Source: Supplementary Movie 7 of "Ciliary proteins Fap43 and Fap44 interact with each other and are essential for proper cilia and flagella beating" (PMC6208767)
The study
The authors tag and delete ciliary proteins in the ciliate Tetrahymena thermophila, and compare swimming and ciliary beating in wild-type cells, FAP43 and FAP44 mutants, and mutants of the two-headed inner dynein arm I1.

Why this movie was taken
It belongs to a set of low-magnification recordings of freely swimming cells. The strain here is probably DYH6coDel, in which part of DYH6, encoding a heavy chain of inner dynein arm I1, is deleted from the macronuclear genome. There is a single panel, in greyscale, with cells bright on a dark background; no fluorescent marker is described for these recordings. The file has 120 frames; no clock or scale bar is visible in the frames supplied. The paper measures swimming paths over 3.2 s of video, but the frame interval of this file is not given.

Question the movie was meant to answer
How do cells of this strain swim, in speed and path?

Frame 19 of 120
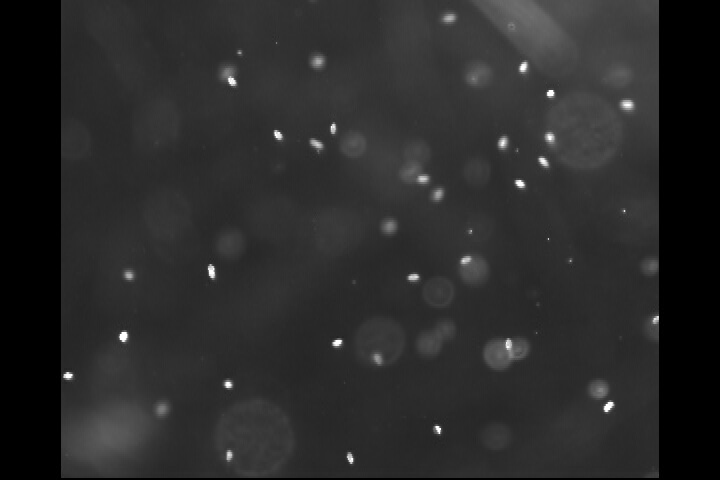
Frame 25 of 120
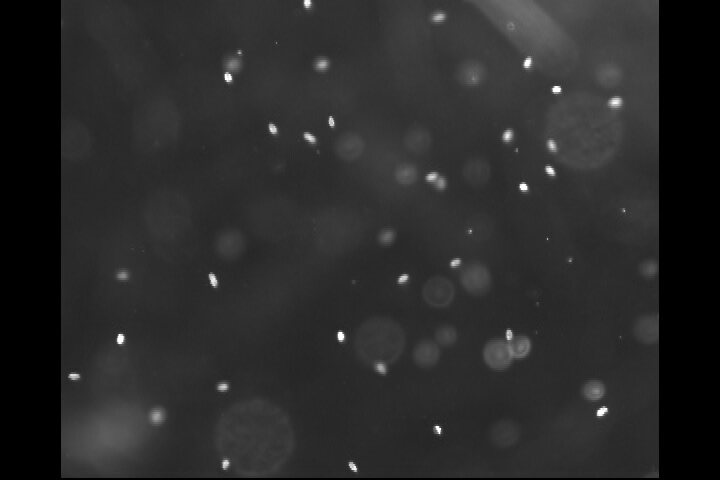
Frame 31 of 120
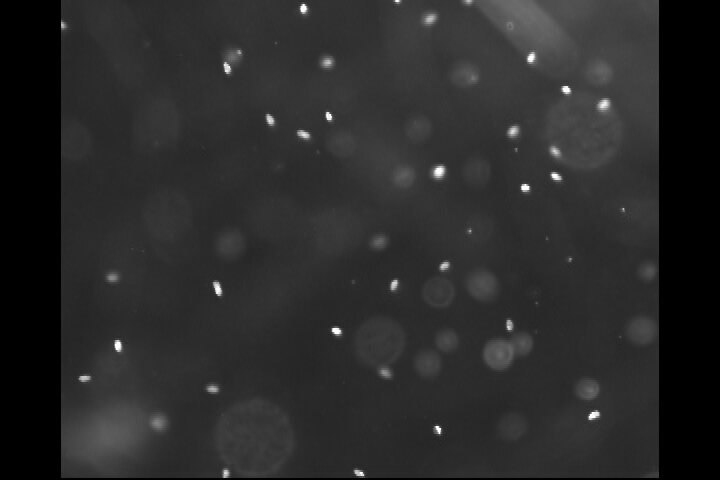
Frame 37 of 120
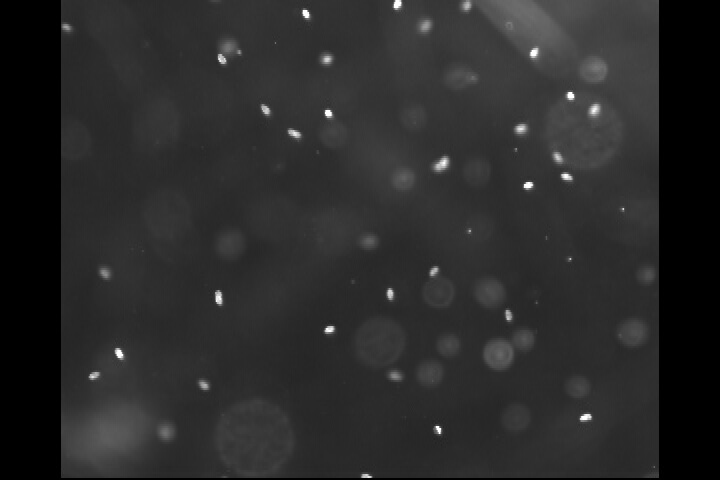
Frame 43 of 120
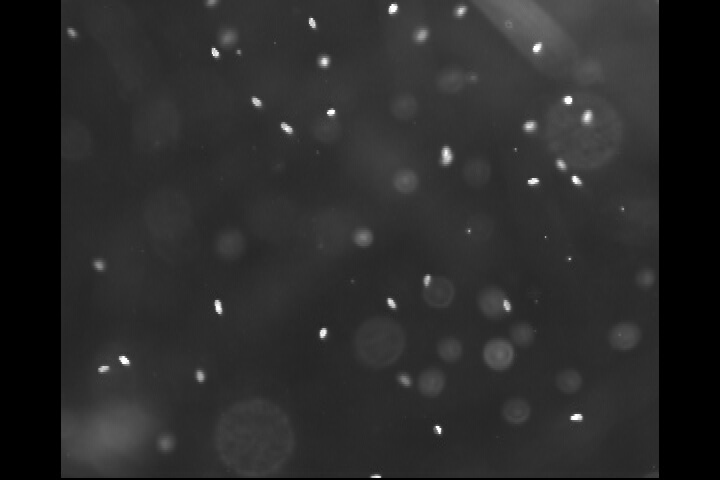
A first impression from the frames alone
A clockwise repeat looper whose loops march sideways, like a helix seen obliquely. Seen: this cell runs right, down, left and up repeatedly, making nearly three clockwise loops. Tops fall near frames 28, 62 and 96 and bottoms near 44, 82 and 115, so the period is about 34-36 frames. Loops are about one and a half body lengths wide and their centre shifts steadily to the right. The cell is sharp and bright through about frame 86 and clearly blurrier by 96-120, so it also moves in depth. The earlier notes took it for a rocking swimmer and the summary counted nine of ten strong turners as anticlockwise. Established: a helix viewed obliquely projects as a looping trochoid, and one helix handedness looks clockwise or anticlockwise depending on whether the cell swims toward or away from the viewer. Inference: at least some tight looping here is ordinary helical swimming with a wide radius, nearly along the line of sight, rather than planar circling at a surface. The anticlockwise tight looper could then be the same motion in the opposite depth direction.

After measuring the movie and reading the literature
A looping cell is a helix seen obliquely
One Tetrahymena cell that draws sideways-marching clockwise loops is most likely swimming on a corkscrew path out of the focal plane, whereas the tight anticlockwise circler it was compared with stays in focus and is really going round in a flat circle.

Two tests the claim needs could not be run: depth was never measured directly, and neither its sign nor the position of the wall is known. Handedness is therefore untested here.

The movie asks how Tetrahymena swims without part of the I1 inner dynein arm. The first reader picked one clockwise looper and proposed a helix seen obliquely. The looper is real: one unbroken track, 2.6 clockwise turns over frames 21-118, period about 34 frames, radius about 7 px. Its rightward drift slows with time and runs against the debris.

What is seen fits a cell tilted towards the line of sight. Its image widens from 2.4 to 4.4 px and dims threefold while other cells stay sharp. Before it blurs, it is already the most foreshortened of 18 sharp cells: elongation 1.23 against 1.44-2.28. Against a simple reading, it is sharp through its first loop and its brightness rises and falls before frame 90. I hold the tilted helix at about 85%.

The second half of the interpretation fails for the cell it was meant for. The tight anticlockwise looper keeps the same focus and a normal elongation of 1.5 through almost three turns, so it is best read as a flat circler. A different cell, main track 23, does loop anticlockwise while coming into focus. Over six movies, 9 of 11 focus-changing turners follow clockwise-out, anticlockwise-in; leaving out the target it is 8 of 10, p = 0.21, and p varies from 0.009 to 0.14 with the cut when the target is kept. Two tracks contradict it. If the sharp plane is the near wall, this is what the published right-handed helix predicts, but that is inference. Flat circlers are anticlockwise in 15 of 20 steady-focus cases.

I also asked whether I1 mutants swim on wider helices. At first they appeared to. In sharp, in-plane cells alone, the swing is 22 deg (DYH6, n = 11) and 27 deg (DYH7, n = 8), wider than wild type (11 deg, n = 14) and FAP43-KO (8 deg, n = 10), but not distinguishable from the DYH6 rescue (14 deg, n = 27) or FAP44 (20 deg, n = 19). With one movie per strain and strains inferred, no I1-specific claim stands.

The source paper measures distance only; Figs 1, 4 and S4 draw paths, several of them wavy. Helical swimming of this species, its handedness and pitch are established. The finding is an ordinary helix in an unusual view, in one mutant cell.

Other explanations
1. Identity swap: excluded by tracking and crops; about 1%.
2. Flat circling near a wall, then departure into depth: the cell is sharp for the first 45 frames; against it, foreshortening is already present then; about 10%.
3. Fluid drift carrying a flat circle: debris moves the other way; about 1%.
4. Stage or focus drift: other cells keep constant width; about 1%.
5. The circler at (328,339) is the same helix in the opposite depth direction: contradicted by steady focus and elongation, though without depth calibration a very shallow pitch cannot be formally excluded; about 5-10%.
6. Clockwise and anticlockwise focus-changing loopers have opposite helix handedness: would not predict the sense-focus link, but that link is weak (9 of 11); cannot be excluded, about 10% (established 3D work finds only right-handed helices).

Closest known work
PMC8531007 (passages opened) is nearest: 3D bead tracking; T. thermophila always swims on right-handed helices (n = 60), pitch 129 +/- 29 um, robust to forward velocity; it also warns that handedness is ambiguous to the eye. Same: helical swimming, and a similar pitch if the scale is about 3.8 um/px (37 px = about 140 um, inferred from Fig. S4E). Left as new: only this mutant cell's oblique view and the weak sense-focus link. PMC6208767 (source, opened): slow swimming, wavy paths drawn but not measured. PMC3794946 (passages opened): Tetrahymena trapped at the water-air interface, no circling sense found. PMC8622496 (passages opened): T. pyriformis at interfaces, no circling found. PMC9776847 (passages opened): other ciliary mutants, distances only. PMC6284593, PMC5832702: abstracts only.

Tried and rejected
Rejected: identity swap, flow, focus drift. One trochoid over all 120 frames fits poorly (rms 5.4 px); shorter windows 0.7-3.3 px.
Against the sense-focus rule: at the 0.15 cut two tracks disagree, a dim DYH7-movie disc (anticlockwise, 5.4 to 7.2) and a tangled rescue cell (clockwise, 3.6 to 3.0); another dim DYH7 anticlockwise disc widens below the cut (8.4 to 9.2). FAP44 track 89 turns anticlockwise with no net change (4.7/4.2/4.8), and wild-type track 45 begins on debris. The cut was set after seeing the target; sweep of cuts: 19/25, 14/16, 9/11, 7/8, 5/5, p = 0.015, 0.009, 0.080, 0.143, 0.100.
Against 'flat circlers are anticlockwise': 12 of 13 in the main, DYH7 and FAP43 movies, but 15 of 20 when the FAP44 and rescue movies are included.
Against an I1-specific wide helix: no difference from rescue or FAP44 once steep and blurred cells are removed.
Not possible: depth calibration, depth sign. A check gave no output and was replaced by a check.

